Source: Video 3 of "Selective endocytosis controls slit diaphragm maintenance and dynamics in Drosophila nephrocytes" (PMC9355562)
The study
The authors use larval garland cell nephrocytes, which resemble kidney podocytes, to study the slit diaphragm, a protein complex that is part of the filtration barrier. They tag the fly nephrin (Sns) at its own gene, image it live, and manipulate nephrin and endocytosis for short periods.

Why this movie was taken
It is part of the work on what happens to slit diaphragms after they have been disrupted. Nephrin was silenced by RNAi, then RNAi expression was stopped (in this set of experiments by a temperature shift from 31°C to 18°C, using GAL80ts); the cell is filmed 3.5 days after the transient silencing. Green is nephrin-GFP, with GFP at the C-terminus of nephrin. In normal nephrocytes, nephrin forms fingerprint-like lines in tangential (surface) sections. Single-channel confocal live imaging of a dissected nephrocyte in Schneider's medium with agarose. The printed clock runs from 00:00 to 00:59; the caption gives elapsed time in minutes. Scale bar 5 µm.

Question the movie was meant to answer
After nephrin silencing has been stopped, does the nephrin-GFP pattern change during the filming period, and if so, how and how fast?

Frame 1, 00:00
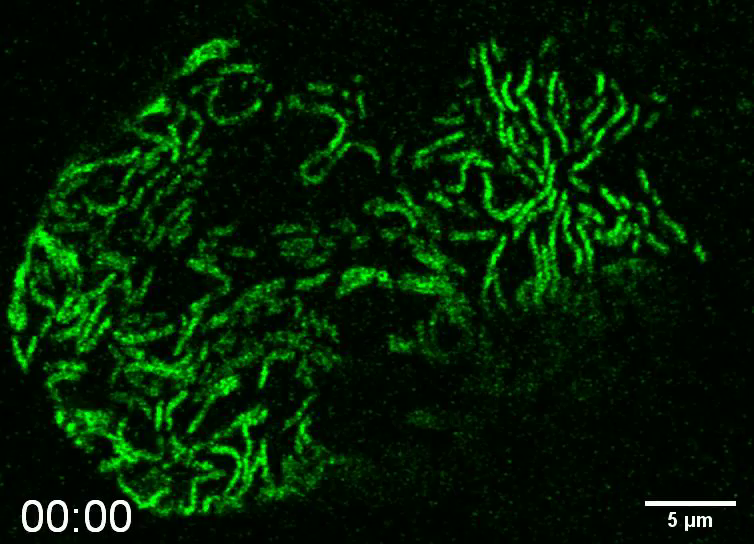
Garland nephrocytes filter hemolymph. Their plasma membrane folds inward into a network of channels, and slit diaphragms built from nephrin (Sns) and its partner Kirre bridge each channel mouth beneath the basement membrane. Molecules that pass this double filter are endocytosed from the channel walls. Because the GFP sits on nephrin's cytoplasmic tail, it reports where the protein is, though not whether a given molecule belongs to a working diaphragm. Seen face-on, each line should mark a slit opening.

Silencing cut the nephrin supply, and the cell has now had 3.5 days at 18°C to restore it. In other work, 29 hours of nephrin silencing left intermediate levels and shorter lines that still had normal molecular architecture (PMC12489029), so some lines here may be survivors rather than rebuilt. The movie asks whether the architecture is fixed or still being rearranged over an hour.

At the start, nephrin is in lines, but the order is incomplete. One surface region carries long, separate lines converging on a common point. Elsewhere lines are short, curved, looped or broken, with nephrin-free membrane probably lying between them, and nephrin gathers in broad patches near the cell margin. Some dark areas may simply lie outside the optical section, and obliquely cut membrane could broaden the marginal patches. One frame cannot show whether these gaps are closing or opening.

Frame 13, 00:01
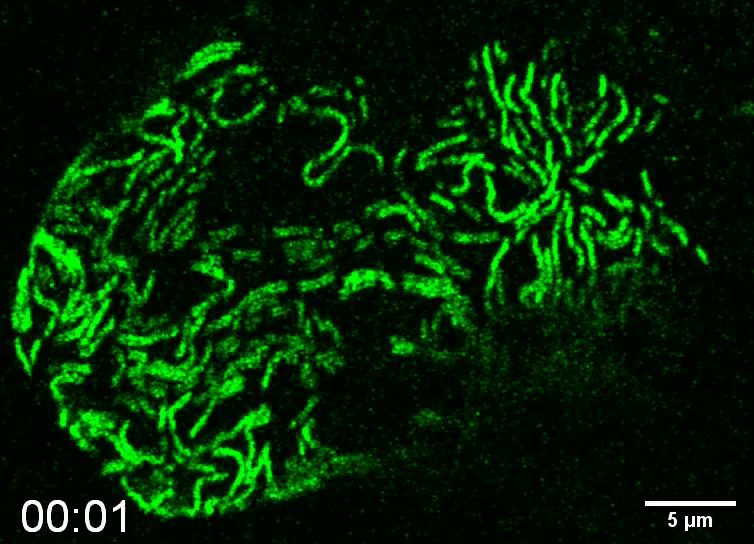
Over this first minute the nephrin network holds its shape. The converging lines, the hooked line near the upper margin and the small loop beside it all keep their form and their neighbours, and I see no line clearly growing, breaking or fusing. Any remodelling is therefore too slow to show in a minute. That fits nephrin held in place by binding its partners across the slit and by anchorage beneath the membrane, rather than drifting freely, although a stable line could still exchange individual molecules.

Nephrin-GFP looks brighter at 00:01, but the rise is abrupt and affects nearly the whole cell at once, so refocusing or a changed signal level explains it better than a burst of new nephrin delivery. The sharper view partly resolves the patch at the upper margin into closely spaced strands. At least some of the "broad patches" noted earlier are therefore probably crowded lines on steeply curved membrane, not unorganised nephrin.

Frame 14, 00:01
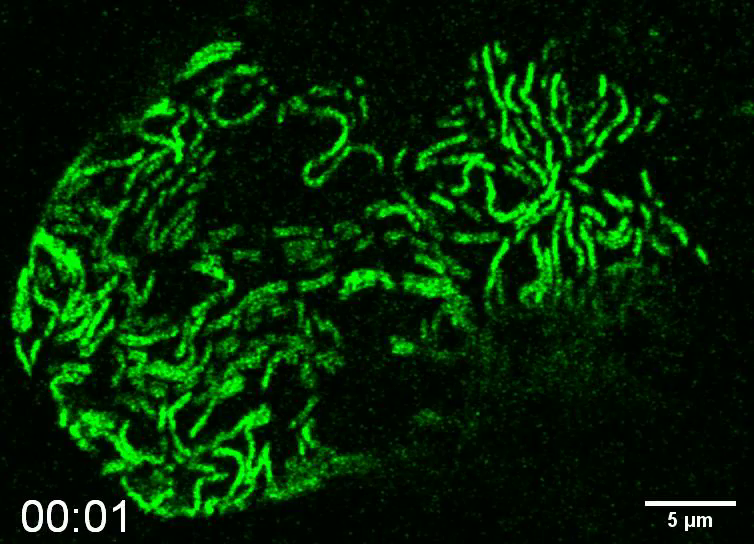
The nephrin network shows no change here, and this adds no new evidence that it is stable. The clock still reads 00:01 and even the fine background speckle matches, so this is almost certainly the same exposure shown again. Whether lines grow, break or join has to be judged from later times.

The lines running away from the convergence point do not stop at a sharp boundary. They fade into a faint, grainy nephrin signal on the side facing the cell's dark region. This probably means the cell surface curves out of the optical section there, so the lines may continue beyond what is visible. Diffuse nephrin not yet assembled into lines could look similar, and a single plane cannot separate the two. The fading ends should therefore not be read as growing or shrinking tips unless neighbouring lines stay in focus while they change.

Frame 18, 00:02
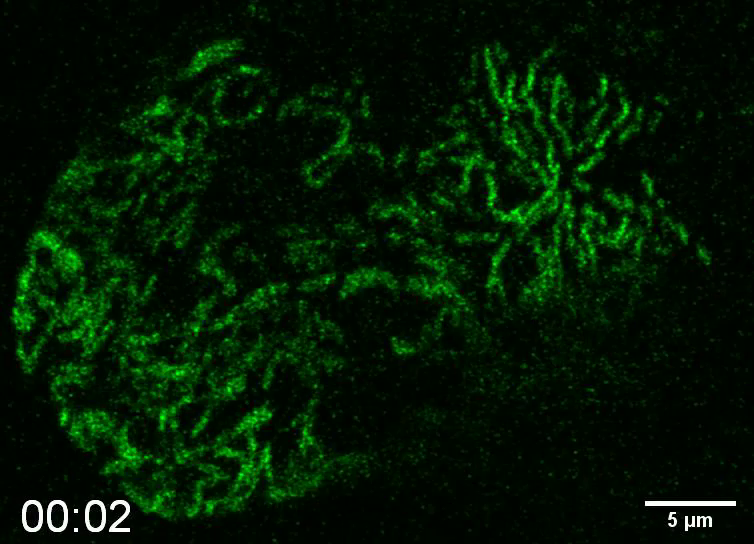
The nephrin network keeps its layout through this minute, so I see no convincing assembly or removal of slit diaphragm lines. The converging lines still meet at the same point, and the hooked line, the small loop and the V-shaped lines at the cell margin remain in place with the same neighbours.

Nephrin-GFP drops across the whole cell at once, undoing the rise at 00:01, which strengthens the view that the rise was not new nephrin delivery. The drop is equally poor evidence of endocytosis: nephrin leaving the surface would be expected to thin or break particular lines, probably with vesicle-like spots appearing, and neither is clear here. Lines in the crowded, curved part of the cell blur together more than the converging ones, as a small focus shift would cause. Apparent breaks there, including in the bent line bordering the central dark area, therefore cannot yet be counted as severed diaphragms.

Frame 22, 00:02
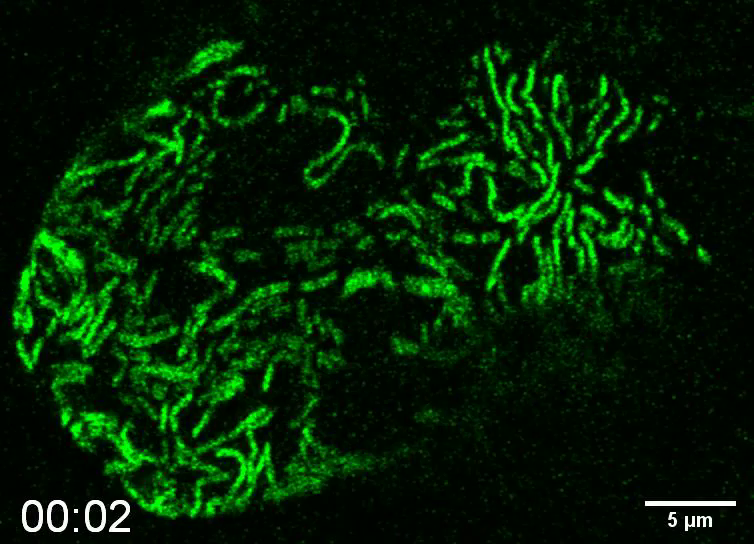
Nephrin's lines have not visibly rearranged here. The clock still reads 00:02, and the converging lines, hooked line and marginal V keep their positions. Nephrin-GFP brightens and sharpens across the cell in a single step, again pointing to imaging rather than new assembly.

The clearer view does show how far recovery has gone. Much of what looked like diffuse nephrin on the crowded side of the cell resolves into short, separate strands, several running side by side, so more of this nephrin is already organised into lines than the dimmer view suggested. The bent line beside the central dark area remains segmented, which updates the previous note: blur alone no longer explains its gaps. They are probably stretches with little nephrin, as expected of incomplete repair, though membrane dipping out of the optical section could also interrupt the line. Whether neighbouring segments later join would help distinguish these possibilities.

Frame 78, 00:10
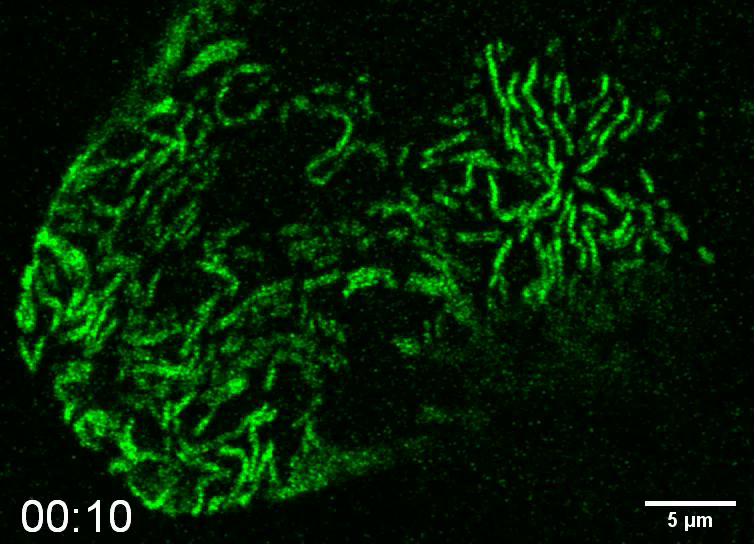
Most nephrin lines hold their positions over these eight minutes, but two changes stand out. The converging lines, hooked line and marginal V remain recognisable, so slit diaphragm architecture here lasts for at least several minutes.

At the outer side of the converging cluster, away from the crowded region, two nephrin lines lie nearly end to end. A small nephrin spot sits beside their gap, close to the end of a short rod. The spot stays bright through 00:09, then falls to about half at 00:10, with weak signal now between the two lines. Its neighbours do not fade with it, so nephrin may be shifting from one line end to another, but a single exposure cannot establish that.

From about 00:06, a hazy nephrin band builds along the upper margin and extends beyond the earlier outline. Such a broad band, without resolved lines, is probably steeply curved or neighbouring cell surface entering the section as the cell tilts, swells or drifts in focus. New nephrin delivery is less likely, since it should fill in lines within regions already in view. The segmented line beside the central dark area shows no joining.

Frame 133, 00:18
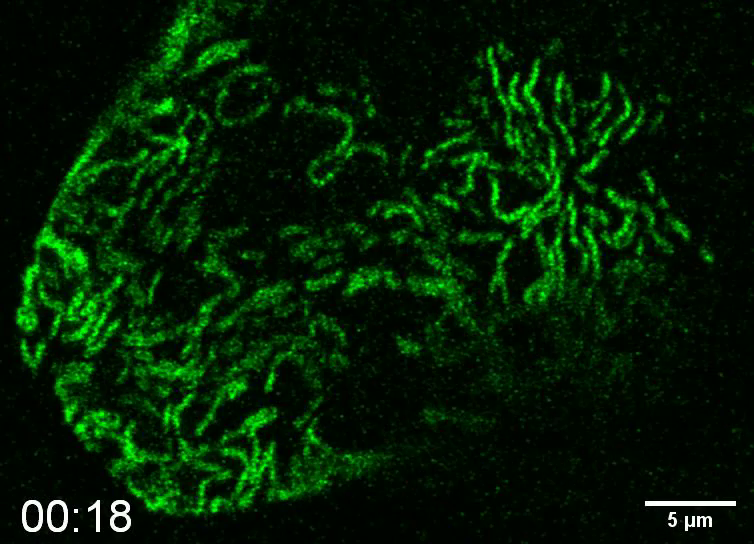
Two slit diaphragm lines join end to end during these eight minutes. At the outer side of the converging cluster, the nephrin spot that had sat beside the gap keeps fading and is nearly gone by 00:14. Nephrin across the gap meanwhile rises from about a third to more than half of the signal in the flanking lines, and the joined line is still there at 00:18. The short rod that had adjoined the spot is left on its own. Nephrin, probably with its partner and the furrow below, seems to have shifted by about half a micrometre from one line end to bridge two others. Nearby lines keep their shape, which makes a focus change unlikely, though a local tilt of the membrane is not excluded.

Elsewhere the nephrocyte keeps its layout, so most nephrin lines have now lasted about 18 minutes. Nephrin-GFP fades and blurs around 00:15 to 00:16, but the same lines are back by 00:18, which suggests focus, not endocytosis followed by rebuilding on the same tracks. The ring near the upper margin and the segmented line keep their gaps, and the hazy upper margin strengthens further as more curved surface enters the section. Rearrangement is therefore possible within minutes, but confined to very short stretches.

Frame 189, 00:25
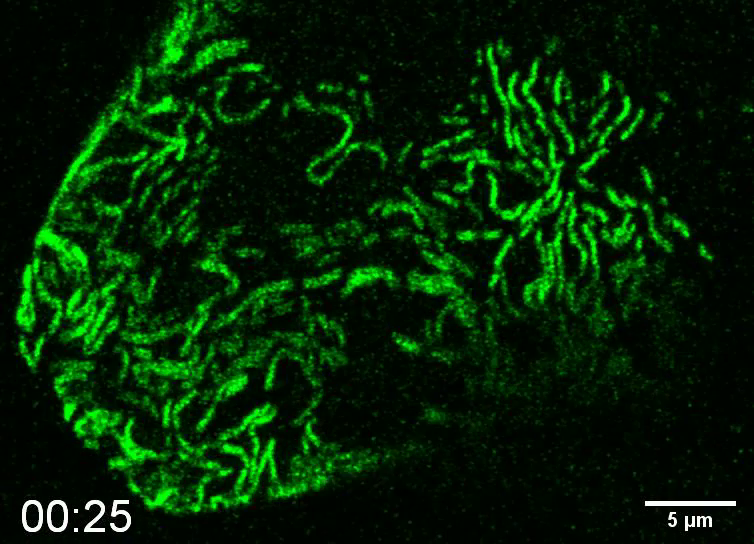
The recovering nephrocyte keeps most slit diaphragm lines in place, extending their visible persistence to about 25 minutes. The converging lines, the hooked line and the parallel strands behind the marginal V all remain, so nephrin is probably still held by its partners across the slit and beneath the membrane. The line that joined end to end at the outer side of the converging cluster stays connected, so that link is not a brief flicker.

Around the central dark area, the small nephrin arc below the segmented line is no brighter relative to its neighbours than in the first minutes, so it is not new. A thin strand running from it along the dark area's lower border does strengthen slightly. Nephrin could be extending a line there, but the haze below the convergence point strengthens in step, so surface slowly entering the section fits better. The segmented line keeps its gaps, and the ring near the upper margin is open, so neither shows closure.

The hazy upper margin sharpens into a thin edge with short strands, supporting steeply curved, nephrin-bearing membrane rather than unassembled protein.

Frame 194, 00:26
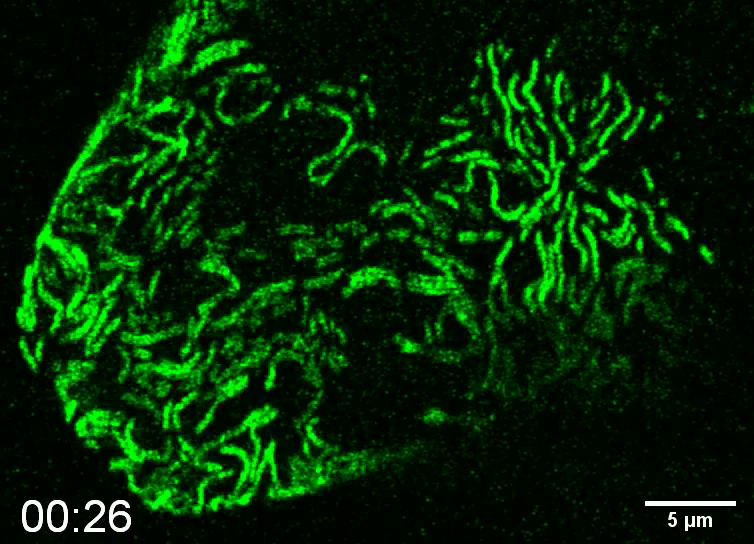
The nephrocyte's slit diaphragm layout does not measurably change over this minute: the converging lines, hooked line and marginal V keep their positions and neighbours. Nephrin-GFP brightens and sharpens across the cell in one step, as at 00:01 and 00:02, so this is again better explained by focus or signal level than by new nephrin delivery.

The clearer view does reveal more of the rebuilt pattern. Below the convergence point, the hazy nephrin resolves into faint, thin strands running on from the bright lines. This supports the earlier idea that lines continue as the surface curves away, although some nephrin there could still be unassembled. The small arc beneath the segmented line likewise looks joined to a longer curved strand, which makes the new extension I considered at 00:25 less likely: it was probably part of an existing line. The segmented line itself keeps a gap toward the convergence point, so repair there remains unproven.

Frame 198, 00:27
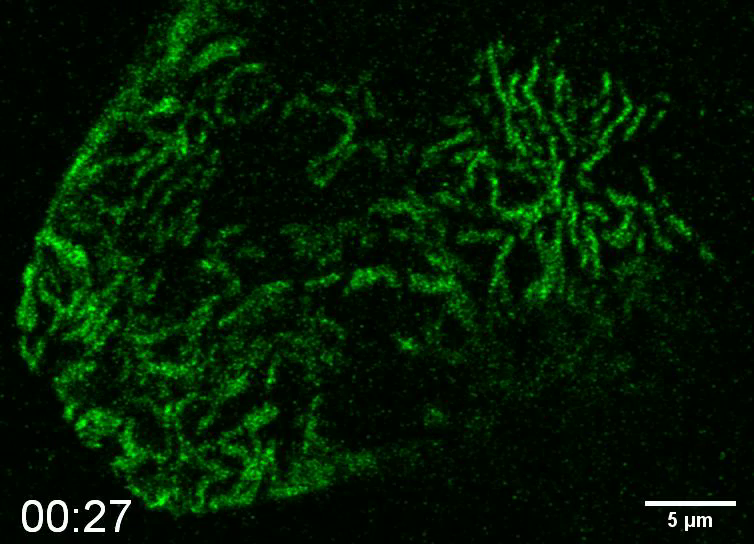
The nephrocyte shows no real rearrangement of its slit diaphragms over this minute. Nephrin-GFP dims and blurs across the whole cell, reversing the step at 00:26, while the converging lines, the marginal V and the main stem of the hooked line stay in place. The converging lines remain fairly crisp, while neighbouring strands on the crowded, curved side run together, as a focus shift would cause. Nephrin removal by endocytosis should instead erase particular lines.

The faint strands below the convergence point return to haze within a minute, so a diffuse look here is weak evidence for unassembled nephrin. The arc beneath the segmented line shrinks to a spot, leaving its link to a longer strand, proposed at 00:26, provisional.

The segmented line keeps its main gaps in the same places in both the sharp and the blurred view. This favours real nephrin-poor stretches, still unrepaired, although membrane leaving the section remains possible.

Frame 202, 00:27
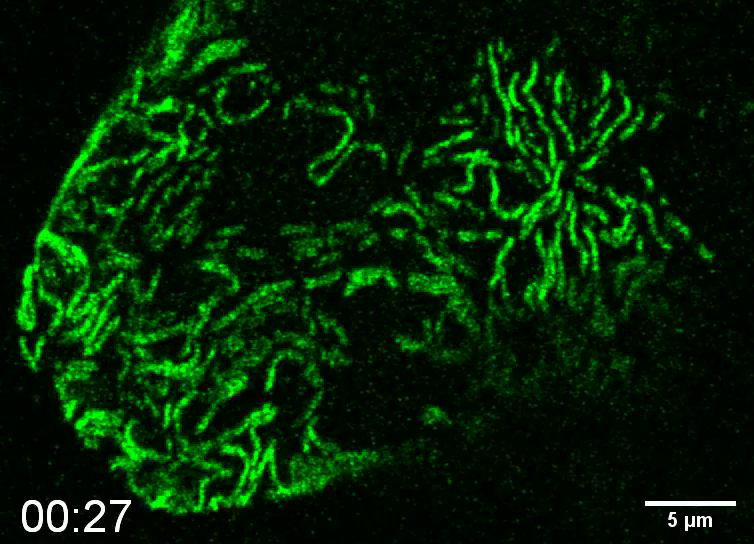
The nephrocyte's slit diaphragms show no rearrangement here: the converging lines, hooked line and marginal V keep their places while nephrin-GFP brightens and sharpens across the cell within the same clock minute. New nephrin could hardly arrive everywhere that fast, so focus or signal level again explains the step.

The sharper view shows how nephrin is partitioned. Behind the marginal V, a blurred patch resolves into closely spaced parallel strands with dark membrane between them, and near the lower margin nephrin forms sharp bends and hairpins. Most detectable surface nephrin here is therefore in lines, probably held there by binding across the slit, and the remaining defect looks more like irregular layout than failure to assemble.

The arc beneath the segmented line is again a longer curved strand, supporting the 00:26 reading. The segmented line keeps its gaps, but its pieces stay broad and grainy while the converging lines are thin. It may lie on tilted membrane, so my 00:27 preference for real nephrin-poor gaps was too strong.

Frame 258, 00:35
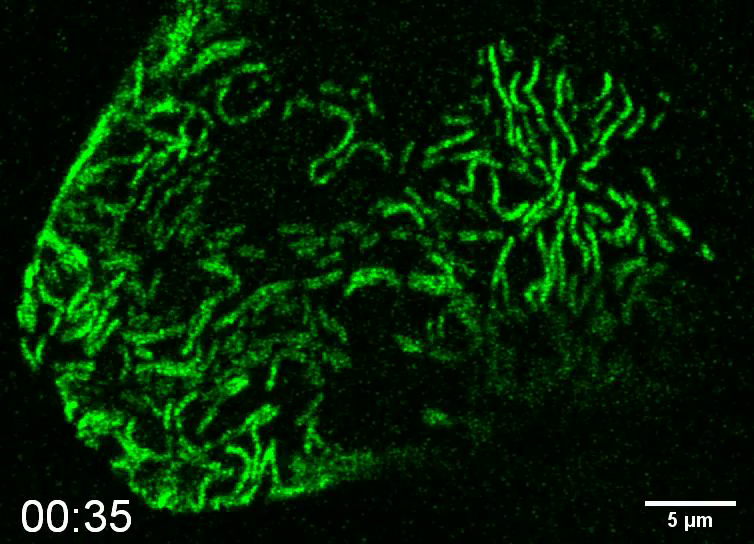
The recovering nephrocyte keeps its slit diaphragm layout through these eight minutes, extending visible persistence of most nephrin lines to about 35 minutes. The converging lines, hooked line and parallel strands behind the marginal V return with the same neighbours after cell-wide dimming at 00:28 and 00:34. These lines therefore probably did not dismantle and rebuild; mutual binding and membrane anchorage could hold them, even if individual molecules exchange.

One line end does begin to change. In the branched bundle near the lower margin, the free tip of a curved nephrin line loses about half its signal between 00:33 and 00:35, while the lines beside it stay sharp. The line is probably starting to shorten from its end, although a tip dipping out of the section could look similar.

The segmented line's gap farther from the convergence point looks slightly filled at 00:35, but its signal is still far below that of the pieces on either side, so this is not repair. Nephrin removal or addition, where it occurs at all, stays local and slow.

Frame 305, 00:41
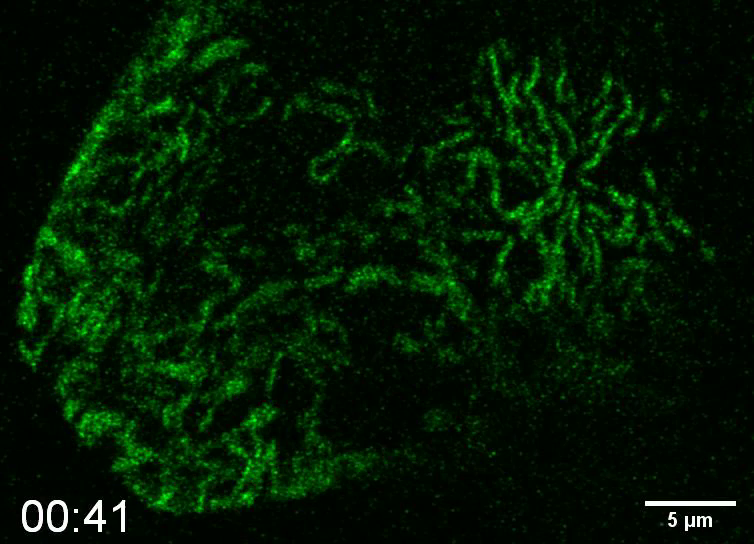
One slit diaphragm line visibly shortens over these six minutes. In the branched bundle near the lower margin, the free end of a curved nephrin line that began to fade at 00:34 draws back by a further few tenths of a micrometre, and its new tip becomes a bright knob. The lines on either side keep their ends, so neither focus nor a whole-cell movement explains it well. Nephrin at the lost end has probably slid or collapsed back along the line rather than simply vanishing, because the tip brightens as the line shortens; local endocytosis of part of it is also possible.

Elsewhere the nephrocyte keeps its layout, extending the persistence of most nephrin lines to about 41 minutes. Nephrin-GFP swings from one exposure to the next, strong at 00:36 and late in 00:38, weak at 00:39 and weakest at 00:41, while the lines stay on their tracks. The crowded, curved side again blurs more than the converging lines at 00:41, as a focus shift would cause, so the general loss of strands is not disassembly. The segmented line looks smoother only in this blurred view, so blur rather than repair probably bridges its pieces.

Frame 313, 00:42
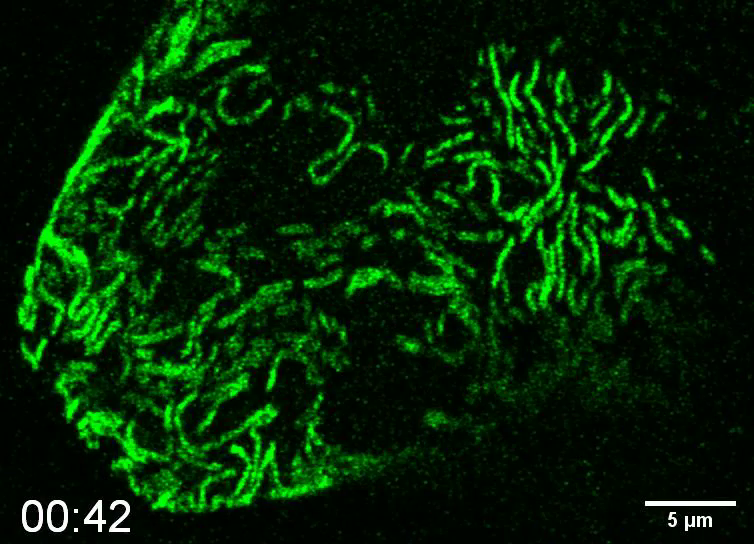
The nephrocyte keeps its slit diaphragm layout over this minute. Nephrin-GFP brightens and sharpens across the whole cell, with the converging lines, hooked line and marginal V on their former tracks. Focus or signal level therefore explains the recovery better than new nephrin delivery, and most lines have now visibly persisted for about 42 minutes.

Near the lower margin, hazy fragments resolve into a long U-shaped nephrin line ending in a small loop. It emerges along its length as its neighbours sharpen, so it was probably already there rather than newly joined. Some broad pieces now have brighter edges, as if two nephrin lines ran too close to separate; obliquely cut membrane could look similar.

The segmented line is again in clear pieces, confirming that blur bridged it at 00:41. The ring near the upper margin also remains open. Neither gap shows lasting repair, so any rebuilding here is probably slower than the filming period so far.

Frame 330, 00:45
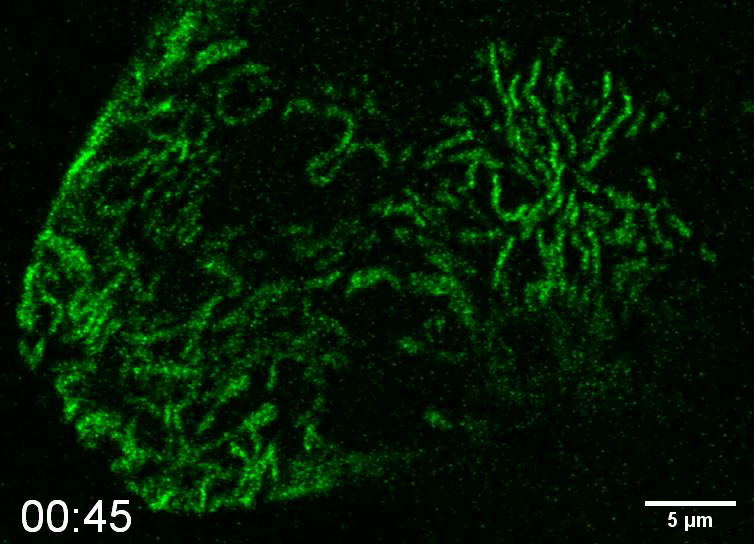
The nephrocyte keeps its slit diaphragm layout, extending the visible persistence of most nephrin lines to about 45 minutes. Nephrin-GFP weakens a little at 00:43, recovers in part by 00:44 and fades again by 00:45, while the converging lines, hooked line and marginal V stay on their tracks. That reversal argues against nephrin being endocytosed and replaced, and against photobleaching as the sole cause. Strands on the crowded, curved side again lose definition more than the converging lines, as a focus shift would cause.

The U-shaped line near the lower margin loses its continuous bend, leaving mainly pieces of its limbs, and the curved strand beneath the segmented line shrinks to spots. Their neighbours fade too, so neither loss is good evidence of local removal.

Between the ring and the hooked line's upper end, a short upright strand and a grainy patch now look like one small arch. Both pieces have been there since 00:00, and they ran together in the same way in the blurred view at 00:02, so blur rather than new nephrin probably makes the arch.

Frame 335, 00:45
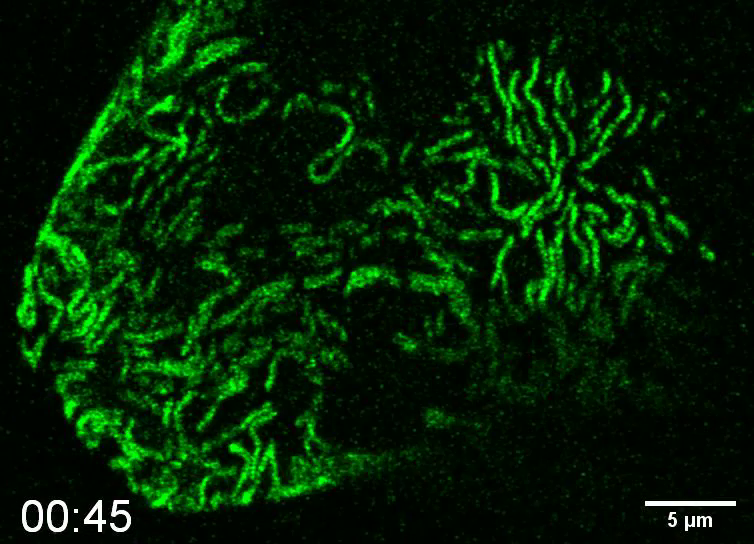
The nephrocyte's slit diaphragms stay on their tracks while nephrin-GFP brightens and sharpens throughout the cell in one step within the same clock minute. That is far too fast and uniform for new nephrin delivery, so the losses earlier at 00:45 were also not endocytosis.

The sharper view shows more of the rebuilt layout. Beside the convergence point, a grainy patch resolves into a tightly curled nephrin line, and behind the marginal V one of the crowded strands doubles back in an S-shaped bend. Nephrin here is thus assembled into lines but meanders, probably because neighbouring slits have not been aligned or spaced evenly, though normal curvature could contribute.

The small arch between the ring and the hooked line sharpens along with its neighbours and separates again into an upright strand and a patch, as in the first minutes, so filling-in remains unsupported. The segmented line keeps its gaps, again showing no lasting repair.

